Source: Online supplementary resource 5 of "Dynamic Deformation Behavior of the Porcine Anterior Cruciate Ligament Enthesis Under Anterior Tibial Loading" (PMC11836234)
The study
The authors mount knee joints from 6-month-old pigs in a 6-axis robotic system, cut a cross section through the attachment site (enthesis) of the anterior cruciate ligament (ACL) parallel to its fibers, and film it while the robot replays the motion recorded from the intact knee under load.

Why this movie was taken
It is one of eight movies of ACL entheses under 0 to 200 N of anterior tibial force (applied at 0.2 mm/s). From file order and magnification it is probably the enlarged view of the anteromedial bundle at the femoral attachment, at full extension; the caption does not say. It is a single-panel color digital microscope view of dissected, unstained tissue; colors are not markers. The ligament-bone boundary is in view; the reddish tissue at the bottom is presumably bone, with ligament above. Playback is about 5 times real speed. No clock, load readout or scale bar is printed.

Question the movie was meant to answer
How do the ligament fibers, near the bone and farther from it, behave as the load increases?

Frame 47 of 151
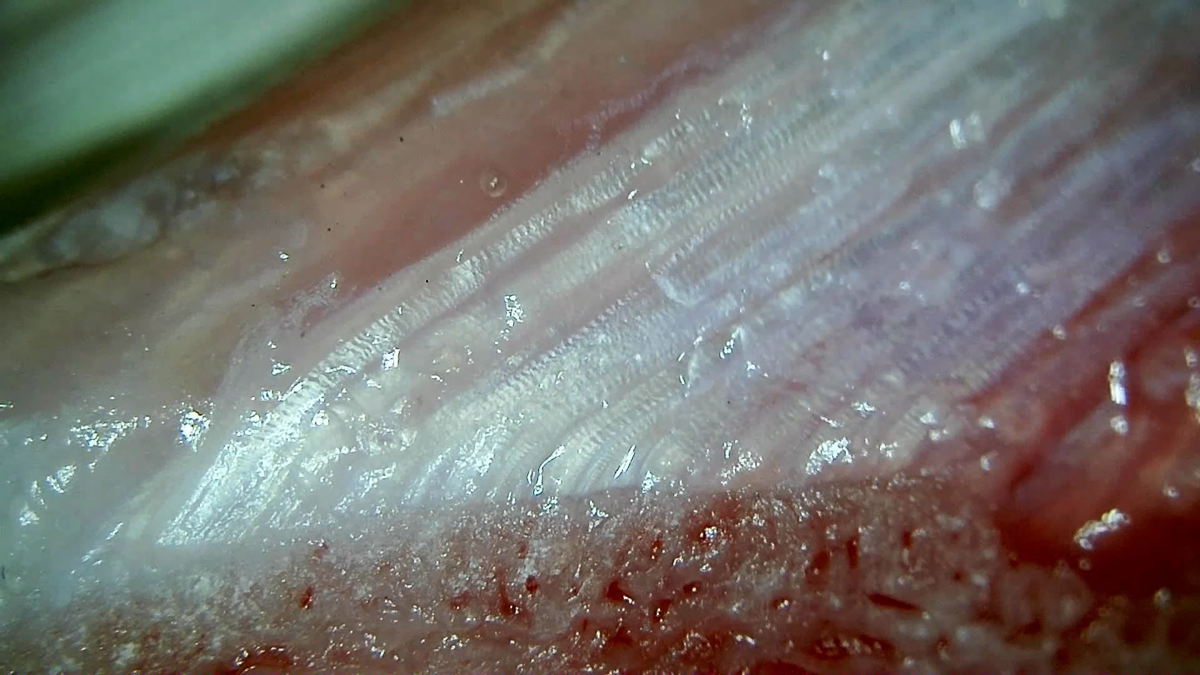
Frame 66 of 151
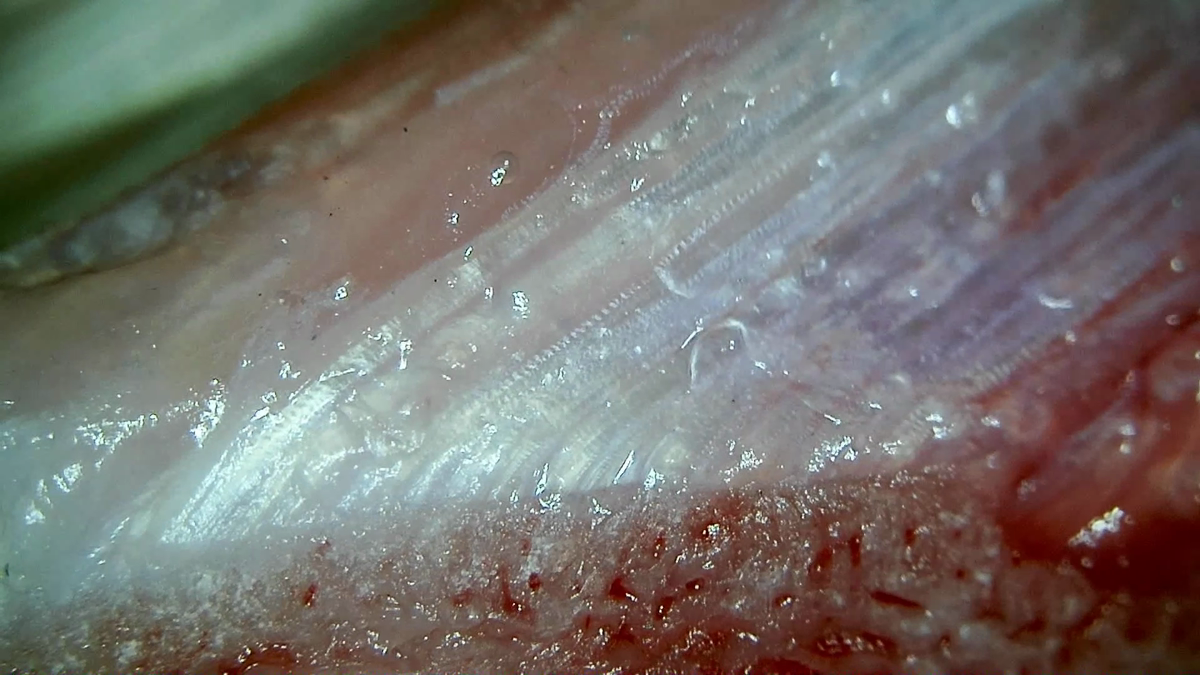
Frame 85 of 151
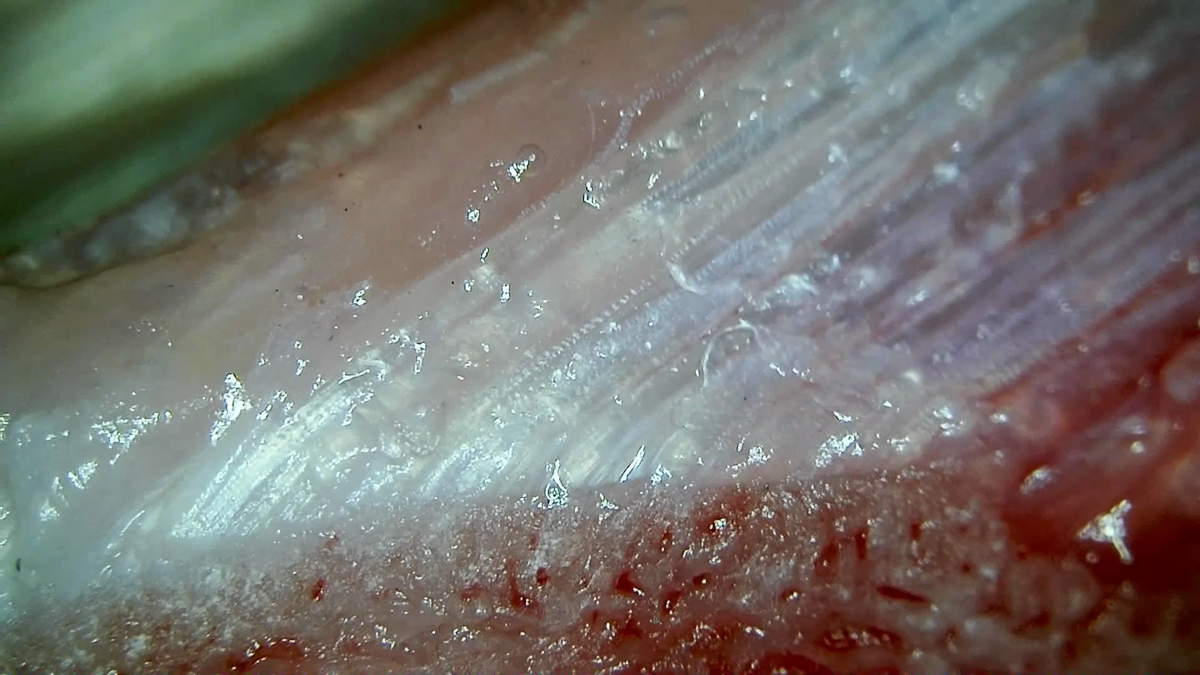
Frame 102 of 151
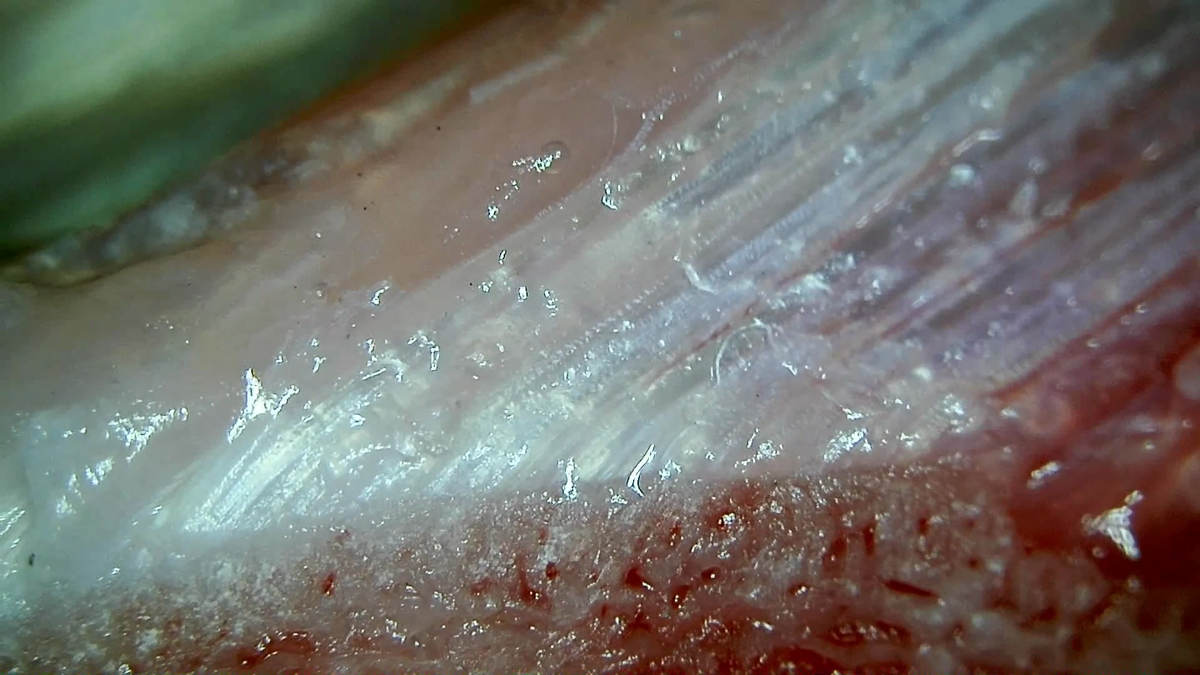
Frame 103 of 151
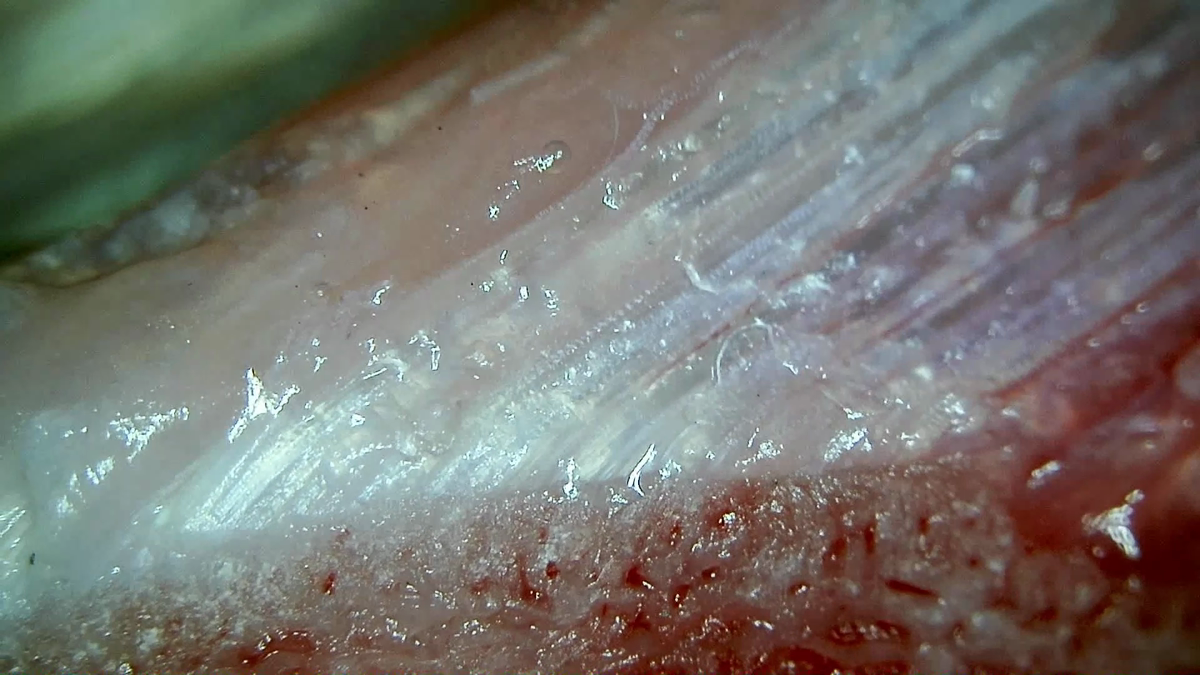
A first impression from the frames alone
Rotation is uneven along one enthesis: the outer and middle insertion straightens while the deep end stays curved and crimped. The outer bend nearly straightens, whereas fibers at the deep end keep most of their bend and the deep marginal fascicle is still clearly banded at frame 151. Inference: load is carried mainly by the outer and middle part at this joint position, leaving the deep part as a reserve recruited at another angle or higher load. Fibers shortened by sectioning could also stay slack.

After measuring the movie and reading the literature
One ligament edge tilts but keeps its bend
In one cut section of a pig knee ligament under load, fibers at the deep edge of the bone attachment tilted about as much as the outer ones but lost less of their bend, and one edge strand kept visible crimp; whether it carries less load, or was just left slack by the cut, is untested.

First, what could not be tested. The idea that the deep fibers are an unloaded reserve needs the marginal fascicle traced to both ends, a parallel section, and other joint angles. None exists here: there is one specimen and one section, and the femoral views at 60 and 90 degrees were out of focus. A stretch test was possible and gave no support: apparent lower stretch at the deep end disappeared with other tracker settings, with the deep margin near bone reading +3.6 to +8.0 percent, much like the middle.

The ACL's fascicles are wavy (crimped) when slack, straighten when pulled, and in this enthesis bend as they approach bone. The reader said rotation is uneven, with the deep end staying curved and crimped. As a statement about rotation this is wrong. Near bone, the deep end tilts 13 to 15 degrees and the outer part 16 to 18 in four of four tracker settings; the middle tracks least, 4 to 5, although line angles at another middle spot show more. As a statement about bend it is partly right. Rotation near bone minus rotation higher up gives a bend loss of at least about 12 degrees in the outer and middle parts, about 6 to 8 in the deep part and 3 to 5 at the deep margin. The order holds in every setting, but these reuse the same pixels, and bone patches show errors up to 8 degrees in one setting and about 2 in the others. Deep fibers also began with less bend.

The deep marginal fascicle is visibly banded at frame 151, in focus. Yet bands also persist in middle and outer fascicles away from bone, and another deep near-bone patch fades. So residual crimp is patchy rather than a simple outer-to-deep gradient. My automatic crimp map missed these late bands, so this rests on inspection.

The ordinary explanation is unequal tension among fascicles in a section made by peeling off and cutting fibers. The authors' check that the remaining ligament bore 193 N is a total and cannot exclude one slack fascicle. Starting geometry and natural reserve remain rivals. Of four other movies, none repeats the whole pattern and one hints at an edge fascicle that uncrimps late.

The paper reports crimp loss and maintained bend with one averaged angle per region, and its figure of this specimen appears to crop the deep margin. Uneven load over the femoral attachment is known from cutting in eight human knees. What is left is a small image-level example in one section.

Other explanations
(1) Anatomical reserve recruited at other angles or loads (the reader's reading). For: bend and crimp retained at one end; uneven load by position is known in human knees. Against: no stretch difference survives, crimp persists elsewhere, one angle only, 60 and 90 degree femoral views out of focus. About 20%.
(2) Starting geometry: deep fibers begin with less bend (about 15-25 versus about 33 deg outer and 30 middle, inferred), so have less to lose; no load difference needed. For; rotation near bone is similar. Against: does not by itself explain retained crimp. About 20%.
(3) The banded margin is peripheral tissue not loaded in this bundle; it borders red soft tissue. About 8%.
(4) Optical: fluid film, glare and view change hide outer bands; outer sharpness falls 0.61 to 0.33. Middle near-bone bands vanish by frame 85 with nearby texture in focus, so not the whole story. About 7% as main cause.

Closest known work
Nearest opened besides the source: PMC4348375 (passages). Sequential cutting in 8 human knees: central area resists 82-90% of anterior drawer force, anterior and posterior fan-like margins 2-3% and 11-15%. Same: uneven role by position on the femoral attachment. Differs: force not images, human, whole attachment; match of its margins to this deep end not established. 
PMC11836234 (source, opened): crimp loss and maintained bend, no map by position. 
Abstract or opening only: PMC12578471 and PMC8383361 (porcine insertion subregions), PMC4943914 (human femoral enthesis heterogeneity). 
Left as new: only the image-level contrast in bend loss and residual crimp along one enthesis, in one specimen.

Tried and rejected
Stretch along fibers as evidence of unequal load: not stable between tracker settings, withdrawn; outer-far patches ranged -18 to +6%. Crimp filter map: sees frame-1 bands but misses bands visible at frame 151 and fires on bone pores; its zeros not used. Local crimp spectra: contaminated by glare in deep windows, and they do not show the deep margin retaining bands cleanly. File 6 strains of 29-70%: tracking failure. First line-angle script crashed, rerun as a check. No duplicate frames evident; one larger frame change at 102-103.

